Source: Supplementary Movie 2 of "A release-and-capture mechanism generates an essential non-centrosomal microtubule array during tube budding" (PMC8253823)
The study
The authors examine how microtubules are organised in epithelial cells of the salivary gland placode, the patch of embryonic epidermis that buds inwards to form a tube, and what centrosomes and microtubule-associated proteins contribute.

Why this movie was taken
To compare growing microtubules around centrosomes in living placodal cells of a control embryo (top row, Asl-GFP EB1-mCherry) and an embryo overexpressing γ-tubulin (bottom row, ncd::γ-tubulin-EGFP EB1-mCherry). Left: centrosome marker in magenta. This differs between rows: Asterless, a core centriole protein, at the top; the overexpressed γ-tubulin itself, a microtubule nucleator, at the bottom. Middle: EB1-mCherry, which labels growing microtubule plus ends, in inverted grey, so dark means more signal. Right: merge of the two. Confocal imaging, frames 1.14 s apart, printed clock 0 to 33.06 s. No scale bar is visible; cell outlines are not labelled.

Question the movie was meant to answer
Where do growing microtubule ends appear relative to the marked centrosomes, and does this differ between the two embryos?

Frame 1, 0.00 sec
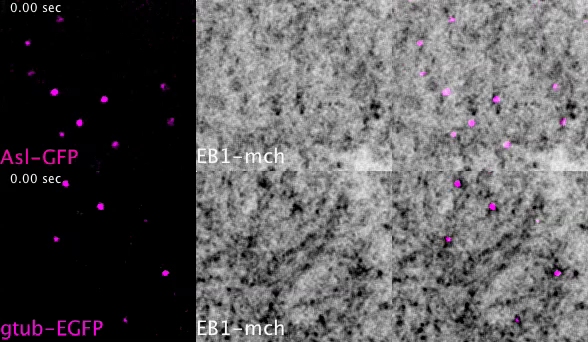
These placodal cells are epidermal cells preparing to fold inward into a gland tube, and each depends on microtubules whose growing plus ends briefly recruit EB1. An EB1 patch therefore reports a microtubule that is polymerising now, not the whole polymer. Centrosomes nucleate microtubules when their centrioles, marked here by Asterless, hold γ-tubulin ring complexes that template new filaments. In many epithelia, microtubules are later released from centrosomes and anchored elsewhere, often near the apical surface, so a centriole need not sit at the focus of an array. The experiment asks whether growth starts at centrosomes, and whether excess γ-tubulin changes that.

In the control, EB1 is mostly diffuse with small patches; some lie near Asterless foci, notably a cluster beside one centriole, while other foci have little EB1 around them. In the overexpressing embryo, the excess γ-tubulin is concentrated in a few compact foci, probably centrosomes, and dense EB1 hugs the brightest ones. EB1 also forms puncta and long aligned streaks well away from any focus, so growth is not confined to centrosomes. Stronger EB1 contrast here could partly reflect expression or focal depth, and one frame cannot show where these ends originated or which way they grow.

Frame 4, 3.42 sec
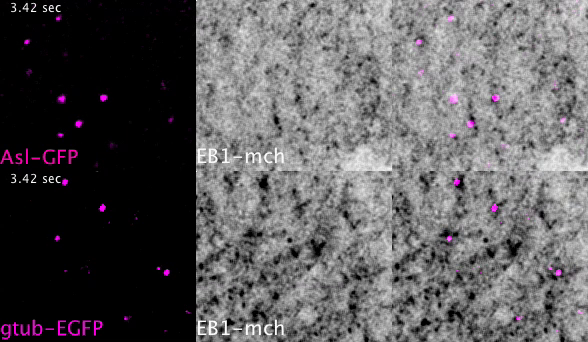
In the γ-tubulin-overexpressing embryo, EB1 turns over within seconds while the centrosomes hardly move. That fits microtubule ends that bind EB1 only while growing, and lose it when they pause, shrink or leave the focal plane. EB1 stays beside the topmost γ-tubulin focus throughout and builds up around the focus to its lower left, so these sites probably keep supporting new growth. The focus furthest right gains a small γ-tubulin satellite by 1.14 s, perhaps a fragment of pericentriolar material or a second centrosome coming into focus, yet its EB1 thins by 3.42 s, so recruitment there fluctuates.

Growth away from centrosomes continues too: the long EB1 streaks break into puncta, and a dense EB1 cluster gathers where no γ-tubulin focus is visible.

In the control, the EB1 cluster near the centriole at the right disperses, and a short streak forms beside a central Asterless focus. Several other Asterless foci still lack EB1 enrichment, and some fade, probably by drifting out of focus. No outward track from any centrosome can be followed yet.

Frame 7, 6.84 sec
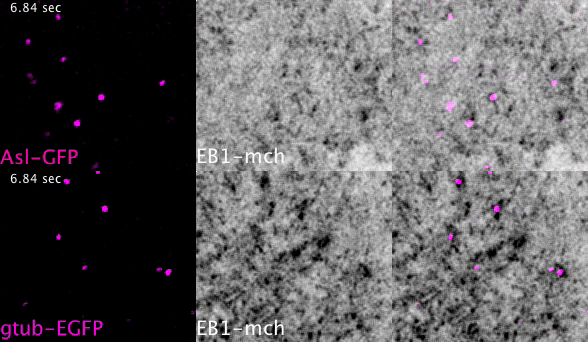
In the γ-tubulin-overexpressing embryo, centrosomes recruit growing ends repeatedly, with EB1 rearranging around foci that barely move. EB1 returns to the focus furthest right by 4.56 s, surrounds much of it by 5.70 s and remains, so its earlier thinning was a lull. A compact EB1 patch appears just below the second focus by 5.70 s and persists. The EB1 beside the lower-left focus changes shape from frame to frame, as expected if successive ends grow out in different directions, although none can be tracked.

The dense EB1 cluster away from any bright focus extends into a diagonal band by 4.56 s and persists. Its microtubules may grow along a shared bundle, seeded by non-centrosomal sites or arriving from centrosomes out of plane. A small γ-tubulin focus appears below it by 6.84 s with little EB1, so visible γ-tubulin alone does not predict local growth.

In the control, centrioles can recruit growing ends too. A compact EB1 patch forms against the faint lower centriole at the right by 5.70 s and stays, and the streak beside the central Asterless focus shrinks to a patch that remains next to it at 6.84 s. Most other centrioles lack clear enrichment. New Asterless foci appear too quickly for centriole assembly, so they probably moved into focus.

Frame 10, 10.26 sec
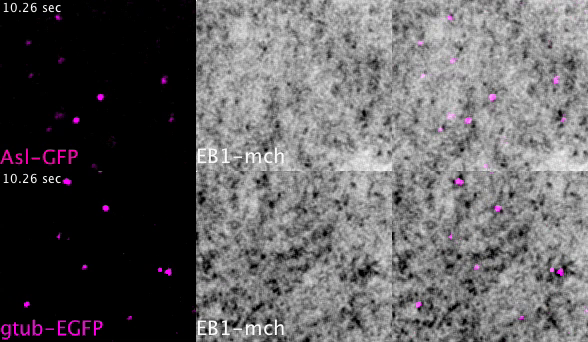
In the γ-tubulin-overexpressing embryo, the paired focus furthest right now looks most like an active microtubule-organising centre. Its EB1 loosens at 7.98 s, then spreads into short arms and becomes a dense, roughly star-shaped cluster by 10.26 s. That fits several microtubules growing outward from one centrosome, probably from γ-tubulin-rich pericentriolar material, though individual ends still cannot be followed. Output is not uniform: EB1 below the second focus thins, and a focus newly visible near the bottom has no comparable cluster.

The diagonal EB1 band away from the bright foci weakens and breaks into puncta by 10.26 s, but the puncta stay on the same line. Fewer ends are growing there in this plane, while whatever guides them, possibly a microtubule bundle, seems to remain; loss of EB1 does not show that microtubules disassembled.

In the control, the compact EB1 patch at the right persists, and the faint Asterless focus beside it becomes clearer, so some control centrioles probably support growth too, though none gathers a comparable star-shaped cluster here. One centriole left of centre, with no EB1 around it, has moved to about three focus widths from its neighbour, down from about seven at the start.

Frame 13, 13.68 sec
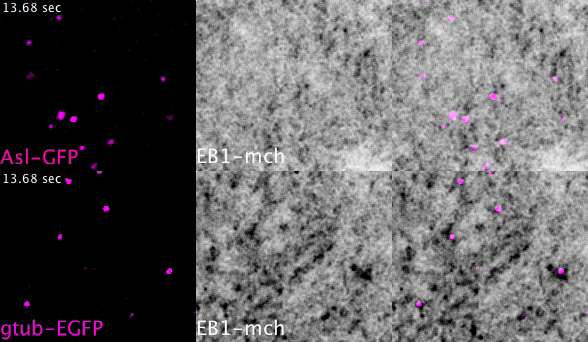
In the γ-tubulin-overexpressing embryo, growth along the diagonal route spreads to a second, parallel lane. EB1 realigns there by 11.40 s, and by 13.68 s the strongest row of puncta lies about three focus widths from the earlier band, on the side facing the rightmost centrosome, while the first lane thins. Several ends probably follow neighbouring bundles that share an orientation. A comet-like patch near the upper end of the new row at 12.54 s may advance along this line, but its direction remains uncertain.

The centrosome furthest right keeps its dense EB1. Its satellite's γ-tubulin nearly disappears by 13.68 s while EB1 persists there, so the satellite probably moved out of focus or those ends are already independent of it. The focus left of centre brightens and gains an EB1 patch beside it, whereas the one below it fades.

In the control, the compact EB1 patch at the right disperses. Several Asterless foci brighten or appear without matching EB1 clusters, so a centriole in focus does not guarantee strong local growth. The one moving toward its neighbour brightens but still has no EB1 around it.

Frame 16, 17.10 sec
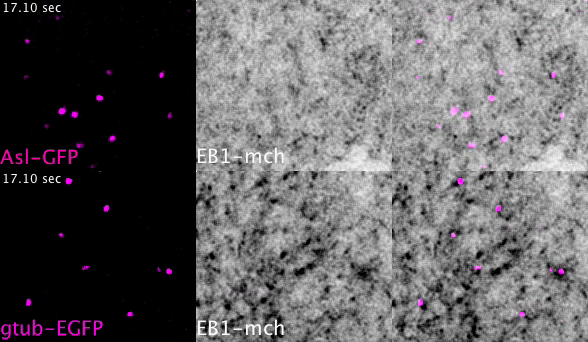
In the γ-tubulin-overexpressing embryo, the centrosome furthest right keeps producing growing ends at its highest level so far. Its satellite returns at 14.82 s, so the earlier disappearance was probably a focus change rather than loss of γ-tubulin. Dense EB1 with short arms surrounds the pair, peaks at 15.96 s and is only slightly weaker at 17.10 s. The topmost focus follows a different course: its EB1 is sparse at 15.96 s and gathers again by 17.10 s, so neighbouring centrosomes do not peak together.

Along the diagonal route, the row of puncta breaks up, then re-forms as short, thick, roughly parallel segments. The small γ-tubulin focus near its lower end brightens, but most of this EB1 lies to one side of it, so it is not clearly the source. Another focus appears and vanishes without a cluster.

In the control, an EB1 patch beside the upper central centriole persists to 15.96 s, then fades. Loose puncta collect near the centrioles at the right without forming a dense focus. The two centrioles that were approaching reach their closest, under two focus widths apart, at 15.96 s and begin to separate by 17.10 s, with no EB1 cluster between them.

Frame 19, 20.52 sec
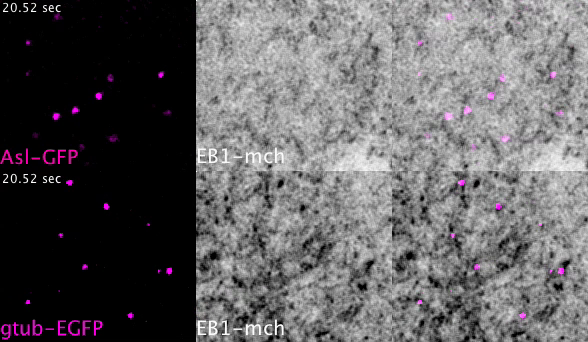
In the γ-tubulin-overexpressing embryo, the centrosome furthest right loses and regains growing ends. EB1 around it loosens at 18.24 s, gathers into one compact patch by 19.38 s, and lies in two patches on opposite sides by 20.52 s, one of them a short streak starting at the focus. New rounds of nucleation sending ends in opposite directions could produce this, though their paths are unresolved.

Not all dense EB1 moves outward. A rod-shaped EB1 patch about two and a half focus widths from the topmost centrosome stays in place from 18.24 to 20.52 s. Successive ends growing through the imaging plane along a steep bundle could look like this; placodal cells are known to build bundles along their apical-basal axis (PMC4064686).

Along the diagonal route, EB1 aligns into two nearly parallel rows at 18.24 s, then weakens and fragments by 20.52 s, consistent with growth along neighbouring bundles. The γ-tubulin focus near its lower end meanwhile becomes more compact, so the two do not rise and fall together. A dense EB1 patch at the far left also holds its position without a visible focus, while a small new focus lacks a cluster.

In the control, loose puncta give way to a thin streak near the right-hand centriole, but offset from it. Other centrioles shift slightly without strong EB1 recruitment.

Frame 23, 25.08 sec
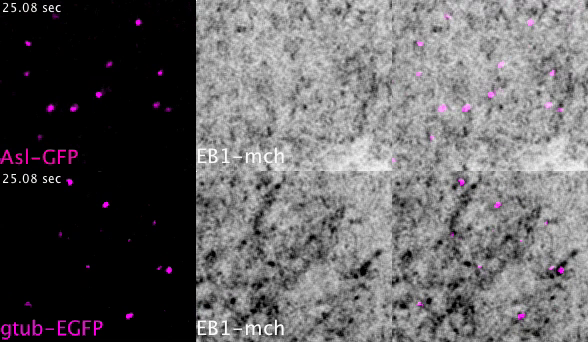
In the γ-tubulin-overexpressing embryo, the centrosome furthest right now shows the clearest outward growth so far. The EB1 streak beside it lengthens into a comet-like shape by 21.66 s, and its outer end moves progressively away from the γ-tubulin focus, reaching about three and a half focus widths by 25.08 s, while dense EB1 remains at its base. This is what one or several microtubules would produce by polymerising with plus ends outward as new ends keep forming behind them. The patch on the opposite side gives way to EB1 aligned with the streak.

The EB1 rod beside the topmost focus, by contrast, stays within about one focus width of its earlier place, so it is not an end travelling across the plane. EB1 also flanks the left-of-centre focus at 21.66 s, then fades. By 25.08 s a curved row links this area with the neighbourhood of the topmost focus, but which of the two, if either, seeded it is unclear. The diagonal route is weaker than at 18.24 s; EB1 thickens mainly at its upper end at 22.80 s and is patchy again by 25.08 s, as γ-tubulin in the focus near its lower end dims.

In the control, more Asterless foci come into focus, but EB1 near the right-hand centrioles remains loose puncta and faint streaks, with no comparable outgrowth.

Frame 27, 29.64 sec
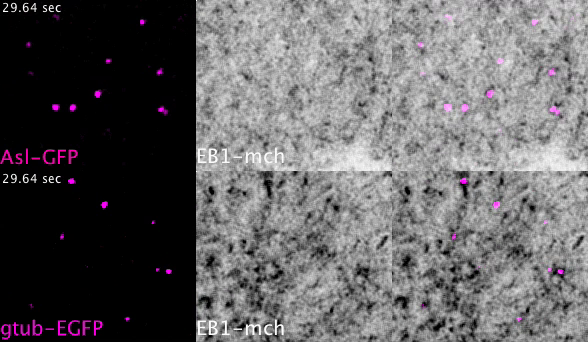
In the γ-tubulin-overexpressing embryo, a growing end now separates visibly from its centrosome. The streak beside the focus furthest right splits by 26.22 s, leaving a short EB1 comet that moves further outward in each frame, from about four focus widths away to six and a half by 29.64 s. Its pace is nearly constant, as expected of one microtubule polymerising steadily. This is the movie's clearest track: EB1 rides the polymerising tip and falls off the older lattice behind it, so the gap does not mean the microtubule has broken or left its centrosome. Dense EB1 stays around the focus, probably marking newly started ends.

The topmost focus may produce similar growth. EB1 curves between it and the steady rod beside it at 26.22 s, then a short streak points down from the focus itself, longer by 28.50 s. Meanwhile EB1 along the diagonal route disperses into scattered clumps, and EB1 beside the focus nearest the bottom left thins as that focus dims.

In the control, the right-hand centrioles draw close together, by real movement or tilt, and a small EB1 patch appears beside them by 29.64 s, but no comet can be followed outward.

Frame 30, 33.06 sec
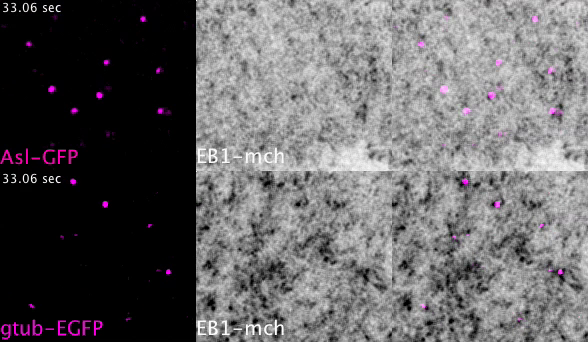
In the γ-tubulin-overexpressing embryo, the centrosome furthest right ends the movie with another round of outgrowth. Its outward comet is still present but weaker at 30.78 s and can no longer be followed by 31.92 s, having stopped growing or left the imaged region; EB1 around the focus thins meanwhile. By 33.06 s new streaks extend away on the side opposite its satellite, probably a fresh set of growing ends. The topmost focus keeps close EB1, but its downward streak stretches thin at 30.78 s and is gone by 33.06 s, while EB1 gathers around the second focus. Along the diagonal route, EB1 forms a line reaching the small γ-tubulin focus at 30.78 s, so that focus could seed some of this growth, then condenses toward the upper end.

In the control, a long curved EB1 streak appears beside the right-hand centrioles at 30.78 s, then breaks up, leaving a patch by the lower pair; its origin is unclear. The left-of-centre centriole separates from its neighbour again, from about three to five focus widths, without EB1 enrichment, perhaps pulled by motors.

Overall, strong EB1 accumulation at centrosomes is clearer with excess γ-tubulin, but a few control centrioles, especially the upper central one, also keep modest EB1 beside them. One embryo each and different markers limit the comparison.

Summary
Placodal cells continually grow new microtubules, and EB1 marks each plus end only while it polymerises. With excess γ-tubulin, a few centrosomes that barely moved recruited EB1 repeatedly. The one furthest right carried dense EB1 throughout, with a roughly star-shaped cluster at 10.26 s and a peak at 15.96 s. A streak grew from it from about 20.52 s, and a separate comet moved steadily outward from 26.22 to 29.64 s, fading after 30.78 s. New streaks lay beside it at 33.06 s. Such repeated growth fits continuing nucleation in γ-tubulin-rich pericentriolar material.

EB1 also gathered away from bright foci. A diagonal zone held two parallel lanes about three focus widths apart, whose places stayed nearly fixed while their EB1 rose and fell (6.84, 13.68, 18.24 s). A rod of EB1 beside the topmost focus hardly moved from 18.24 s on.

In the control, EB1 was weaker. Four of twelve followed centrioles had more EB1 beside them than matched positions elsewhere, most consistently the upper central one; the others showed no clear excess. A long streak at 30.78 s had no clear origin.

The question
The movie answers this partly. With excess γ-tubulin, growing ends concentrate beside the four brightest long-lasting foci, most strongly the one furthest right. The outward comet at 26.22–29.64 s is the best evidence that growth starts at a centrosome. Much EB1 also appears elsewhere (0.00, 6.84, 17.10 s), so centrosomes are not shown to be the only source. In the control, the association is weaker and limited to some centrioles, with no traceable outgrowth. The difference agrees with γ-tubulin promoting centrosomal growth but does not prove it. Each condition has one embryo, EB1 level and focal depth may differ, and control EB1 contrast declines slowly, probably by bleaching. The markers also bias the comparison: Asterless shows centrioles whether active or not, whereas γ-tubulin picks out those already loaded with nucleator. In the study's Supplementary Movie 1, from an EB1-GFP Cnn-RFP embryo, three bright Cnn-marked centrosomes carry strong EB1 throughout, so dense centrosomal EB1 does not require the overexpression.

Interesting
First, EB1 at the centrosome furthest right waxes and wanes over seconds while γ-tubulin persists, and it does not rise and fall with the topmost one. Nucleation may be locally regulated, or ends may simply leave the plane. Fluctuation is clear, cause uncertain. Fast volumetric imaging with comet counts would test this.

Second, EB1 keeps returning to the same two diagonal lanes, and to one spot beside the topmost focus, without a clear focal source. Stable bundles may guide successive ends, lying in the plane for the lanes and crossing it steeply at the spot, or may carry non-centrosomal nucleation sites. The fixed positions are fairly certain, the bundles a guess. Co-imaging total microtubules and Patronin, a minus-end protein, then ablating nearby centrosomes, would help.

Third, one left-of-centre control centriole closes from about seven focus widths to under two from its neighbour by 15.96 s, draws back, nears again around 29.64 s and is about five away at 33.06 s. Seven of twelve followed control centrioles shift by more than two focus widths, against none of eight γ-tubulin foci. The mobile one has no EB1 around it, while two control centrioles with steady EB1 move little, so attached microtubules could anchor centrosomes. I am fairly sure of the movement and unsure of the explanation: another EB1-bearing centriole did move, several shift the same way as if the tissue drifted, and tilt could contribute. Tracking Asterless in three dimensions in both genotypes, with membrane markers and dynein inhibition, would test it.

